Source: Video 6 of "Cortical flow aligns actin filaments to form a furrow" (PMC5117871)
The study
The authors film the cortical actomyosin network in one-cell C. elegans embryos, measure cortical flow, actin filament orientation and furrow ingression during pseudocleavage and cytokinesis, and compare these with a physical model.

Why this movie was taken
It is one of a set of RNAi perturbations. The mother worm was fed ani-1 RNAi for 26 hr to deplete anillin, an actin-bundling protein. Three panels show one embryo: left, Lifeact::mKate2 (actin filaments) in a medial plane; centre, NMY-2::GFP (non-muscle myosin II, tagged at the endogenous gene) in a cortical plane; right, Lifeact::mKate2 in a cortical plane. All are greyscale, by spinning disk confocal. Embryos were slightly compressed on agar pads. The printed clock (min:s) runs from 00:00 to 22:20, about 4 s per distinct frame. Scale bar 10 µm. The frames carry no genotype label; the treatment comes from the caption. Anterior is probably left, but this is not stated for the movie.

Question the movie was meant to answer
How do cortical actin and myosin organisation, cortical movement and cell shape behave over time when anillin is depleted?

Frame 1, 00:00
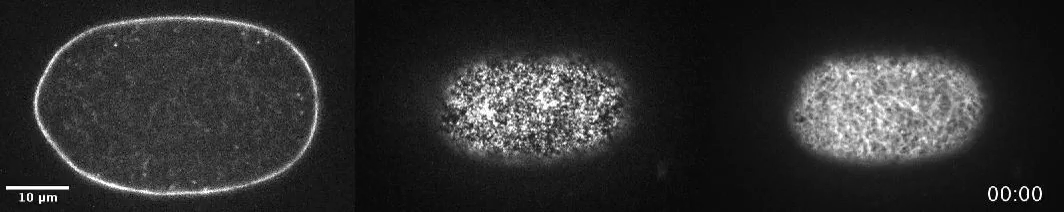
The one-cell *C. elegans* embryo is enclosed by a thin contractile cortex beneath its plasma membrane: a mesh of actin filaments pulled on by the non-muscle myosin NMY-2. In normal zygotes, a cue from the sperm centrosome lowers contractility at the future posterior, so the cortex flows anteriorly. Flow compresses the mesh and can align filaments around the circumference, forming a transient pseudocleavage furrow. Later, spindle signals and RhoA build the cytokinetic ring. Anillin (ANI-1) binds actin and myosin and helps organise them into larger structures; in earlier work its depletion abolished ruffling and pseudocleavage, yet cytokinesis usually still completed. This movie tests how flow, filament alignment and furrowing fare with little anillin.

At the start, the cell appears to be contractile everywhere but not visibly polarised. Lifeact outlines a continuous, smooth cortex in the medial plane, without ruffles or a furrow. NMY-2 is scattered in many small puncta along the whole imaged surface, with a few denser clusters, and actin forms a mesh with short bundles in mixed directions and no circumferential band. This probably precedes strong polarising flow. The smooth outline and fine myosin puncta fit anillin loss, but one frame without a control cannot establish that, nor show flow.

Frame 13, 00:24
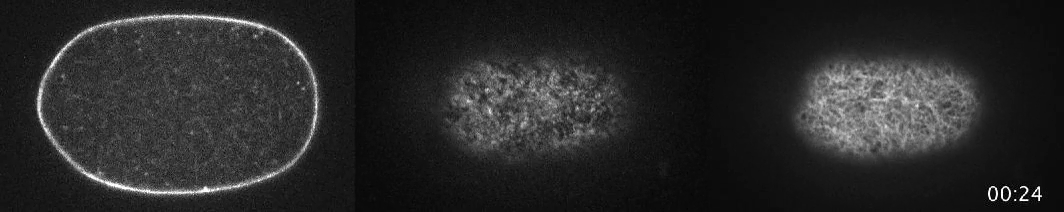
The cortex probably keeps its myosin II, and its probable anterior pole has begun to draw inward. NMY-2 dims over the whole imaged surface by about a third, but cortical Lifeact dims by about a quarter in step with it and both lose fine detail together. The denser myosin clusters fade in place and neither end is cleared first. Two proteins weakening together everywhere, with medial Lifeact unchanged, is what a cortex slipping out of the focal plane would give. A cortex-wide fall in RhoA activity would be another cause, but RhoA is not imaged and nothing here requires it.

The real change is small: the rim at the probable anterior pole moves inward by about 0.5 µm while the opposite pole stays put. Higher contractility at that end could pull it in. Actin remains a mesh of short bundles in mixed directions, and the outline is still smooth, without ruffles or a furrow. There is no directed cortical flow yet.

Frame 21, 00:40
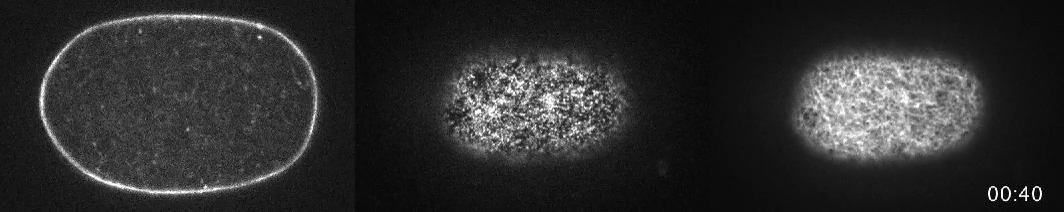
The cortex carries abundant NMY-2 across the whole imaged surface, and its probable anterior pole keeps retracting. Myosin puncta and cortical Lifeact sharpen together in abrupt steps at 00:28 and 00:40, with clusters in broadly similar regions. Reassembly would more likely build up gradually, and in normal zygotes RhoA pulses are local and out of step with one another. The simultaneous jump in both proteins therefore points to the cortex returning to focus, so myosin was probably present throughout; the recovery also rules out bleaching as the main cause.

The pole at the probable anterior has now moved inward by almost 1 µm since the start, at roughly 1.5 µm/min, while the opposite pole is fixed. A slow mechanical asymmetry is therefore already developing, before any visible difference in myosin between the two ends. Actin remains a mesh of short bundles in mixed directions, with no circumferential band, and the medial outline stays smooth and unfurrowed, as expected with little anillin or simply at an early stage.

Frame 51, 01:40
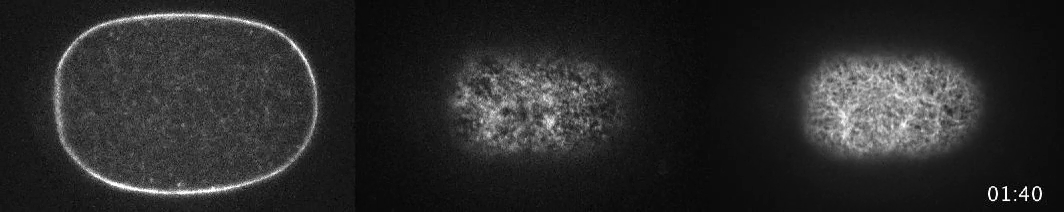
The embryo's mechanical asymmetry is growing: the probable anterior pole, already drawing inward since the start, speeds up from about 1.5 to nearly 3 µm/min and flattens, while the opposite pole stays put and rounded. It has now moved about 3 µm. The cortex next to it shifts toward mid-cell at 1-2 µm/min, whereas cortex nearer the other pole hardly moves, so one end is shortening rather than the whole cortex flowing. Lifeact looks thicker along the flattened pole. Higher contractility there probably pulls the cortex inward, although pressure or material building up beyond it could also contribute.

Actin bundles appear and dissolve within about 10 s, showing fast remodelling. By 01:40 filaments gather into foci, with some radiating from the one nearest the retracting end, and NMY-2 is denser at roughly matching positions, though blurred. This suggests local pulses of contraction rather than a circumferential band. NMY-2 is slightly weaker toward the opposite end, a possible early sign of polarisation. The cortex evidently still contracts with anillin targeted, while no ruffles or furrow appear.

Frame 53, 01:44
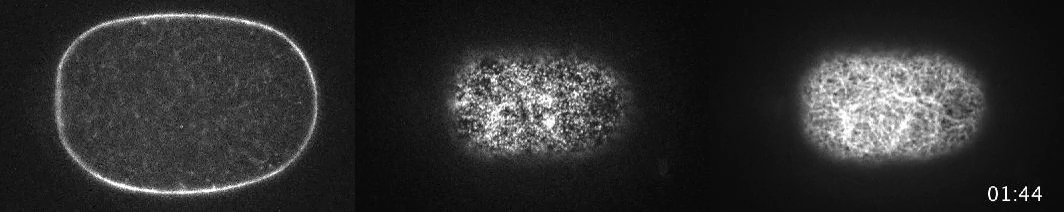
The cortex keeps its local contractile foci over these 4 s, and a difference between its two ends becomes easier to see. The actin focus nearest the retracted pole and another toward mid-cell stay in place and look thicker, with bundles running between them in mixed directions. This fits myosin continuing to gather filaments locally, with no circumferential band.

NMY-2 and cortical Lifeact brighten and sharpen together, too broadly for local assembly alone, so better focus explains most of the gain. The blurred NMY-2 clusters resolve into many fine puncta.

Even with this stronger signal, the end opposite the flattened pole has sparser myosin and a more open actin mesh. That modestly strengthens the case for early polarisation, probably with lower contractility there, although cortical curvature could contribute. Cortex near the flattened pole is still carried inward at about 2-3 µm/min as that end shortens, but the sparser end is almost still, so its lower myosin is not yet explained by flow. The medial outline remains flattened at one pole, without ruffles or a furrow.

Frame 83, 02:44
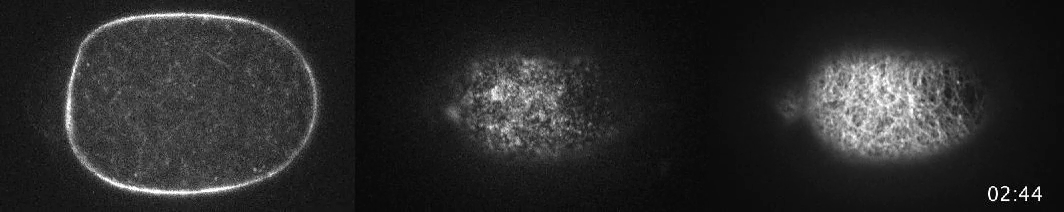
The zygote is now polarising along its long axis, and it appears to do so first by losing cortex locally rather than by flow. From about 01:52 the cortex opposite the flattened pole thins, and by 02:16 it is a zone with few NMY-2 puncta and a sparse mesh of long, thin actin bundles. The edge of dense myosin retreats about 3 µm toward mid-cell in 30 s and then stops. Meanwhile the surrounding actin and myosin barely move, creeping the other way at no more than about 2.5 µm/min, so flow cannot have carried the edge. A sperm-derived cue that locally lowers RhoA activity probably drives disassembly or release of myosin in place.

The flattened pole retracts further and levels off near 5 µm from its starting point. A faint Lifeact rim appears beyond it from about 02:00 and stays behind as a shallow dome. In the cortical plane a patch of fine actin mesh, with a small NMY-2 focus at its base, emerges at the same place. The membrane may have separated from the retracting cortex there; a polar body has not been excluded. No ruffles or furrow are seen.

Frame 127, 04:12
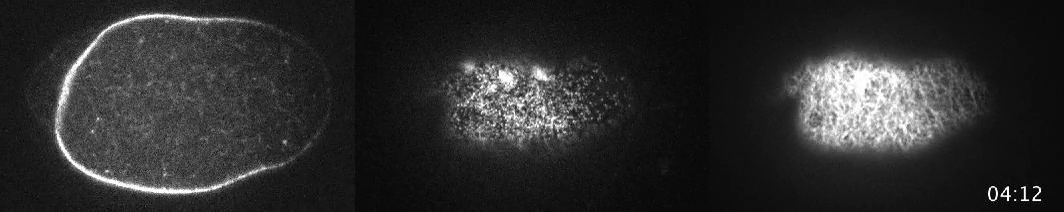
The zygote's cortex now starts to flow. From about 02:48 to 03:50 the whole imaged surface, including the myosin clusters and the mesh beyond the anterior pole, first sweeps across the short axis toward one side at 6-9 µm/min, with the posterior lagging later on. This is rotation of the cortex or embryo; chiral counter-rotation and compression-induced rotation are known in this zygote [PMC4269833, PMC6803361]. From about 03:40 it gives way to anterior flow, near 5 µm/min posteriorly and about 2 µm/min anteriorly, so the cortex between is compressed. More filaments now lie across the short axis.

Medial Lifeact stays thick anteriorly but fades around the opposite pole. From about 03:28 that pole tapers and bulges outward, and by 04:00-04:12 shallow concavities mark the border between the two cortices. A contractile anterior probably squeezes cytoplasm into a weaker posterior. The flattened anterior cortex moves back outward slightly, while the faint dome beyond it persists and its interior gains Lifeact, which favours a cytoplasm-filled bleb over empty space.

Large NMY-2 clusters form with overlapping actin foci, so sizeable contractile structures still assemble.

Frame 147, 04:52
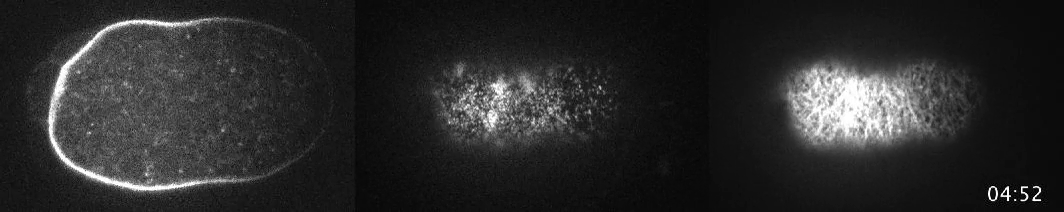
The cortex is being compressed by anterior flow, and its filaments are responding. Actin and NMY-2 in the posterior half move anteriorly at 5-7 µm/min, slowing to 1-3 µm/min in the dense anterior, so material piles up between. Filaments lean across the short axis over most of the imaged surface, most strongly within and just behind the dense actin, as expected if compression along the length turns them.

From about 04:32 actin condenses into a partial transverse band. By 04:40 a new NMY-2 cluster appears toward mid-width within it, forming an irregular row with the older clusters. Convergent flow supplies material, and a local contractile pulse probably gathers it further.

The waist lies just posterior to the densest actin, while the posterior rounds into a broader lobe, which strengthens the case for a shallow pseudocleavage-like constriction over local bulging alone. It stays under about 1 µm deep, although cortical curvature may sharpen its look in the surface plane. With anillin targeted, flow and alignment are therefore present without a deep furrow.

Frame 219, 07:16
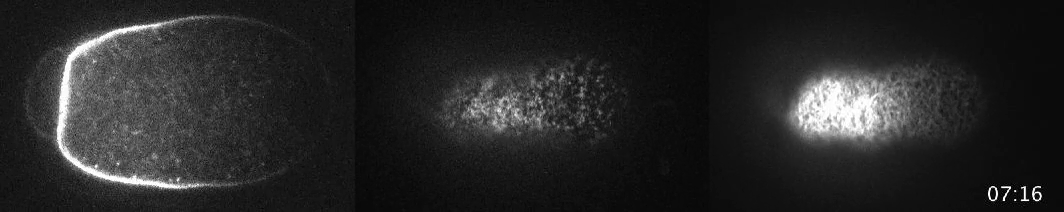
The zygote keeps its anterior flow going while its shallow waist relaxes. Posterior cortex still moves anteriorly at about 5-6 µm/min, falling to 1-2 µm/min within the cap, with no slowing up to 07:16. Polarity establishment is therefore still under way. The concavity is visible at 05:16-05:40, then flattens by about 06:28, leaving a smooth taper from a narrower anterior to a broad posterior. Loss of the large NMY-2 clusters, which break up into finer puncta, and spreading of the transverse actin band into a dense anterior cap probably remove the local pull that held the waist.

NMY-2 stays anterior-enriched, roughly three-fold by intensity, but its posterior puncta stand out singly against a dark background. Cortical Lifeact is steeper still. This Lifeact fusion may exaggerate that difference, since Lifeact::mKate segregates to the anterior more than Lifeact::GFP does [PMC6679585].

From about 06:10 the anterior cortex flattens and pulls in again by about 1 µm, deepening the dome beyond it. The dome's rim has been continuous, and its interior now glows well above the surroundings, so it probably holds cytoplasm.

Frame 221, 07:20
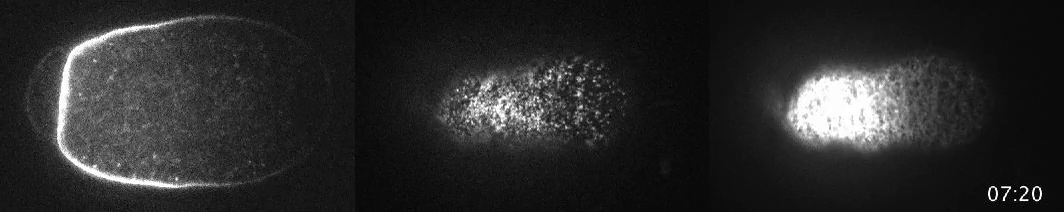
The zygote keeps its anterior actin cap and retracted anterior pole over these 4 s, with no new contraction or furrow in the medial outline. Its cortex goes on flowing: posterior actin moves anteriorly at about 5-6 µm/min, against 3 µm/min or less in the cap. Even a single interval is enough to show that polarity establishment has not stopped.

Cortical Lifeact brightens in the anterior half while NMY-2 puncta become crisper over the whole patch. Medial Lifeact is unchanged, so better focus on the cortex explains this more readily than a sudden burst of actin assembly. The cap is now so saturated that filament direction there cannot be judged.

The sharper view shows abundant, fine NMY-2 puncta in the anterior, about three times as much signal as in the posterior, where puncta are sparser but distinct. Myosin is thus polarised along with actin, though as fine assemblies rather than large clusters, as expected if anillin helps build the larger ones. In the posterior, actin forms an open mesh with gaps, and no circumferential band is evident there.

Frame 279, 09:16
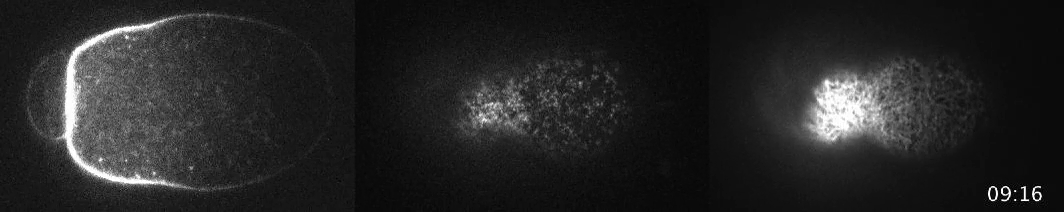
The anterior cortex contracts further while flow continues to feed it, squeezing the cell into a narrow anterior and a broad, rounded posterior. Posterior actin and myosin move anteriorly at 6-7 µm/min and slow to about 1 µm/min within the cap, so the cortex is compressed just behind it. The anterior cortex retracts by about another 1 µm while the posterior pole stays in place, and the dome beyond it deepens; the dome's rim gains Lifeact. The actin cap shortens, which probably reflects sustained tension and convergence, although cortex curving out of the focal plane would also shrink it.

By 08:56-09:16 the imaged cortex narrows into a neck where the cap meets the sparser posterior, and shallow concavities lie at the same border in the medial plane. The waist that had relaxed by 07:16 is therefore returning. Its position fits compression between a tense anterior and a weaker posterior, as filaments lean only modestly across the short axis and form no distinct band.

NMY-2 stays strongly polarised, with puncta crowded anteriorly and sparse posteriorly.

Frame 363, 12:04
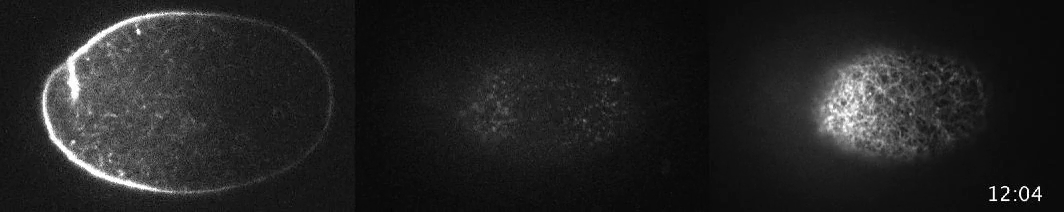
The zygote ends its anterior flow and repairs its anterior bleb. Posterior cortex still moves anteriorly at about 6 µm/min at 09:20, slows to about 3 µm/min by 10:10-10:30 and nearly stops by 11:00. Over the same time anterior NMY-2 falls to about a third while posterior NMY-2 changes little, leaving sparse puncta toward both ends. Losing myosin from the anterior removes the contractility difference that drives flow, and probably marks the change from polarity establishment to maintenance. The neck is already shallower by 10:12 and gone by about 11:08, so this second waist also regresses.

The dome is probably a bleb: membrane separated from the retracted cortex and filled with cytoplasm, as its Lifeact signal now nearly matches the cell interior. From about 09:30 its rim brightens, and by 12:04 it is the continuous, rounded anterior pole. The old cortex, a thick actin plate, frees itself on one side by about 10:55, hangs into the cytoplasm and shortens. New cortex under bare membrane with loss of the stranded one is known from other blebs. Resealing of a cell fragment is less likely but not excluded.

The cap spreads into an open mesh. No cytokinetic band is evident.

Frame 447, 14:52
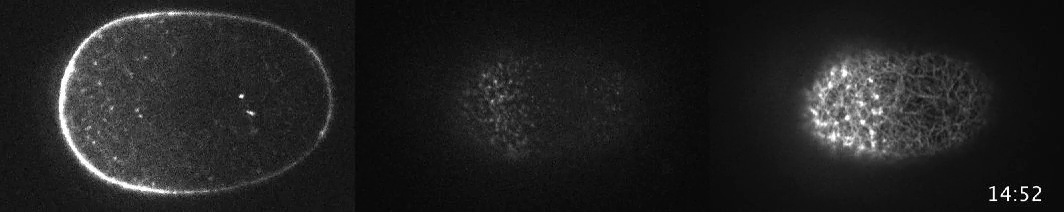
The zygote re-establishes a sharp anterior cortical domain, now with a different architecture and almost no flow along its length (under 2 µm/min). The cap at 12:32 is a dense actin mat. From 13:28 it breaks into discrete foci, which by 14:24-14:52 stud the anterior half and end abruptly near mid-cell, where an open mesh of long filaments begins. NMY-2 shifts from two-ended to mainly anterior, as fine puncta without large pulsed clusters, so the actin foci are probably local assembly sites rather than contractile foci; bases of filopodia, which form in the anterior at about this stage [PMC6679585], are another possibility. An embryo filmed without RNAi in the same study shows similar actin foci and the same two-ended then anterior myosin, so this pattern is not a sign of anillin loss. In normal zygotes CDC-42 supports anterior actomyosin during maintenance; it is not imaged here.

The stranded actin plate is gone by about 14:24, while the anterior pole rounds and draws inward by nearly 3 µm, supporting bleb healing. Small Lifeact bodies gather in the posterior cytoplasm from about 13:40; their identity is unclear. No furrow or circumferential band is evident.

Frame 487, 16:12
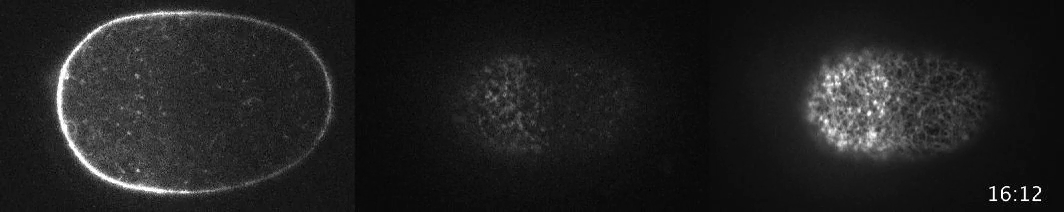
The zygote holds its anterior actomyosin domain at a stable border near mid-cell while the actin inside it remodels quickly. The pattern of foci is still largely recognisable after 4-8 s, about half lost after 16 s and mostly replaced within a minute, whereas the border stays put and there is almost no cortical flow. A steady border around short-lived foci suggests that cortical polarity, probably through CDC-42, continually sustains assembly rather than preserving a fixed structure.

Actin foci merge into brighter patches at 15:08-15:32 and look weaker by 16:12, but NMY-2 rises and falls with them and the posterior mesh also softens at the end. Most of this swing is therefore probably the cortex moving through the focal plane, and it does not show that foci dissolve or that myosin reorganises. NMY-2 remains anterior and finely punctate, with a sparse scatter posteriorly.

The Lifeact bodies in the posterior cytoplasm dwindle after 15:20, so they were transient. The medial outline stays smooth, and no equatorial band or furrow is evident.

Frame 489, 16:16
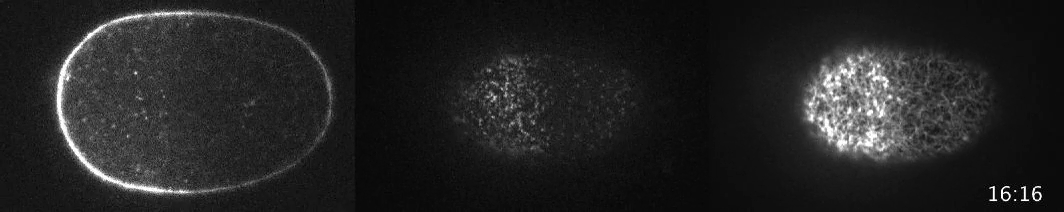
The zygote keeps its anterior actomyosin domain in place over these 4 s, with its border still near mid-cell. Individual actin foci stay put, including the cluster near the anterior end and several along the border, so they persist for at least this long, and the cortex moves at no more than about 1 µm/min. Lifeact brightens across the anterior mat as NMY-2 sharpens along the whole cortex, while medial Lifeact and cell shape barely change. Better focus explains this more readily than a burst of assembly, although some added anterior actin is possible.

The sharper view confirms that the foci had not dissolved during the softer frames just before. NMY-2 is dense and finely punctate anteriorly but also present as sparse puncta posteriorly, so myosin polarity is graded. The posterior keeps its mesh of mixed orientation. With no equatorial band, furrow or convergent flow, there is no sign of early cytokinetic reorganisation yet.

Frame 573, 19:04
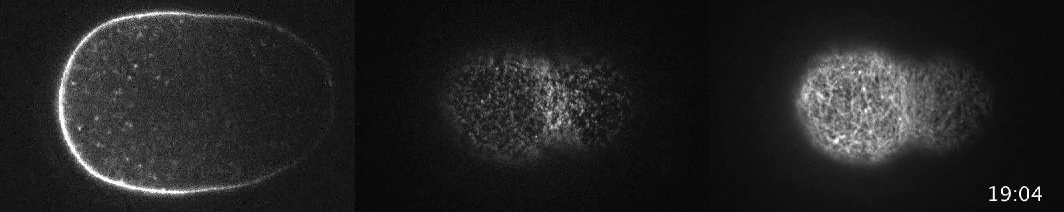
The zygote has begun cytokinesis, rebuilding its cortex from an anterior domain into an equatorial contractile zone. NMY-2 stays mainly anterior until about 17:40. By 18:08 its puncta cover both halves while anterior actin foci dwindle, so focus alone cannot explain the gain. Cortical flow restarts at the same time: posterior actin and myosin move toward mid-cell at about 4 µm/min at 17:52, rising to 7-8 µm/min by 18:56, while anterior cortex drifts only 1-2 µm/min. Myosin concentrates near mid-cell by 18:36 and forms a broad band by 19:04. Anaphase spindle signals probably activate RhoA there, and convergent flow then carries in and compresses more cortex.

Over the last 28 s the cortex narrows at that band, and medial Lifeact shows very shallow concavities. The cortical plane probably exaggerates the depth.

Anterior actin becomes a finer mesh, and at the neck many filaments now run across the short axis, as compression would produce. Posterior medial Lifeact also fades, so its polarity persists in this reporter. Targeting anillin therefore does not prevent myosin focusing, circumferential alignment or furrow initiation in this embryo.

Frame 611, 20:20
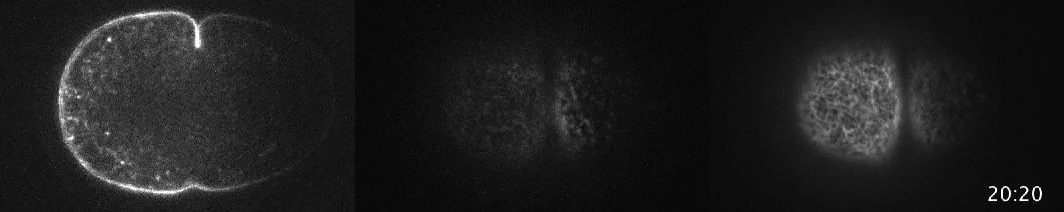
The zygote now drives its cytokinetic furrow inward, mostly from one side, while cortex converges on it from both halves. NMY-2 tightens from a broad band into a narrow line by 19:44-19:52, as actin beside it aligns strongly along the cleft. Posterior cortex flows toward the cleft at 7-9 µm/min, and from about 19:44 anterior cortex reverses to approach it at 3-4 µm/min. The medial notch then deepens at about 7 µm/min, folding into apposed, Lifeact-rich membranes that reach about a fifth of the cell's width by 20:20. The opposite side barely indents. The imaged surface also folds inward, so the dark cleft is ring cortex leaving focus, not lost actomyosin.

In other work anillin depletion makes ingression symmetric [PMC12013513], but blocking ring-directed flow by compression can make symmetric rings close one-sidedly [PMC10709429]. This asymmetry therefore suggests residual anillin or an effect of the slight compression used here; neither is measured.

NMY-2 and Lifeact over the rest of the surface dim together, mostly through focus, but NMY-2 stays clumped along the posterior side of the cleft. The anterior medial rim thins as Lifeact bodies gather beneath it, perhaps shed or internalised cortex.

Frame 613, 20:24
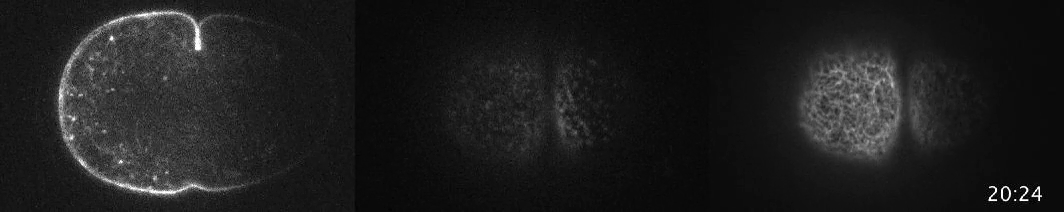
The zygote keeps its one-sided furrow moving inward over these 4 s, and the surrounding cortex keeps feeding it. The Lifeact-rich fold in the medial plane stays intensely labelled at its tip and advances by roughly 0.4 µm, in line with its pace of 6-7 µm/min over the surrounding half minute, so there is no pause in ingression. The opposite notch does not deepen.

Anterior actin moves toward the cleft at about 4 µm/min and posterior cortex at 8-9 µm/min, so flow into the furrow continues from both sides. Within this moving mesh, a bundle near the cleft becomes sharper and gains an oblique branch, while a junction farther away weakens and a curved bundle near the anterior end disperses. Such rapid exchange probably combines filament turnover with bundling, although slightly better focus sharpens the whole mesh.

NMY-2 remains more strongly clustered along the posterior side of the cleft than elsewhere, where both labels are dim in this focal plane. Lifeact bodies persist beneath the anterior cortex, still of uncertain origin.

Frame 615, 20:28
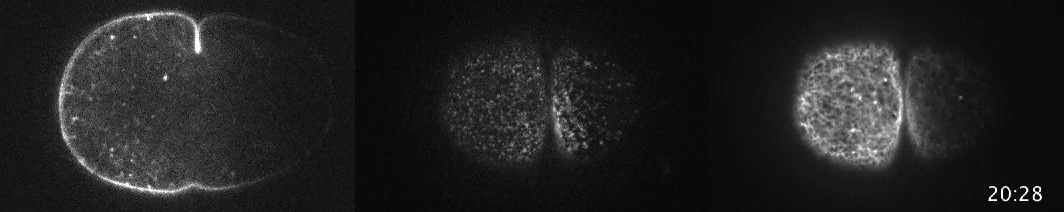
The zygote keeps its one-sided furrow advancing at about 6 µm/min: over 4 s the Lifeact-rich fold reaches only slightly deeper in the medial plane, and the opposite notch stays shallow. Most of the cortical change over these 4 s reflects a shift of the focal plane, probably slightly deeper, since both labels brighten at once, the imaged patch widens, the cleft narrows and the central actin mesh softens while its margins sharpen.

That view is informative. Actin forms a nearly continuous bundle along the anterior lip of the cleft, running across the short axis, which supports circumferentially aligned filaments in the furrow with anillin targeted. Compact Lifeact spots appear within the anterior patch and probably correspond to the bodies seen beneath the cortex in the medial plane, rather than new cortical foci.

NMY-2 resolves into abundant fine puncta anteriorly, so anterior myosin had not disappeared in the dimmer frames before. Larger, denser clusters still line the posterior side of the cleft, where cortex has been arriving fastest, so flow probably contributes to that local enrichment.

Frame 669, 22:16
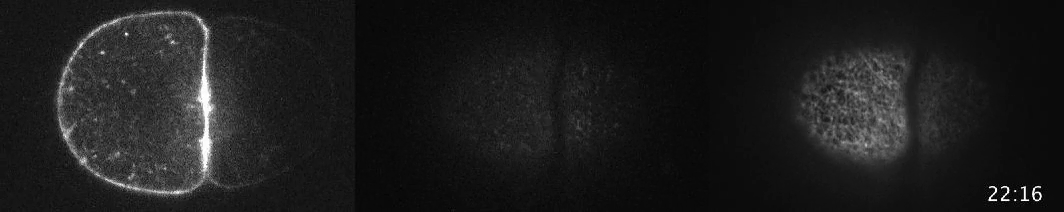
The zygote appears to complete ring closure, separating a Lifeact-rich anterior cell from a Lifeact-poor posterior one. The leading furrow advances at about 9 µm/min past mid-width, slowing after about 21:24. The opposite notch begins to deepen at about 21:00 and soon ingresses just as fast, near 10 µm/min, so the marked one-sidedness was a delay on one side rather than the course of the whole division. A faint Lifeact line spans the remaining gap by 21:40, probably ring cortex closing in from above or below this plane. The partition is continuous by about 21:48 and thicker by 22:16.

Actomyosin contraction probably drives this closure, helped by membrane addition and by posterior cortex that still moves toward the cleft at 4-5 µm/min, so targeting anillin did not block it. One optical plane cannot prove full sealing or abscission. Two broad Lifeact accumulations remain on the partition, suggesting actin left from the furrow tips or new assembly at the cell contact.

Surface NMY-2 fades, including the clusters beside the cleft, while the anterior actin mesh persists. Myosin may be leaving the cortex as cytokinesis ends, though defocus and bleaching could contribute. The anterior excess of Lifeact is partly a known bias of Lifeact::mKate [PMC6679585].

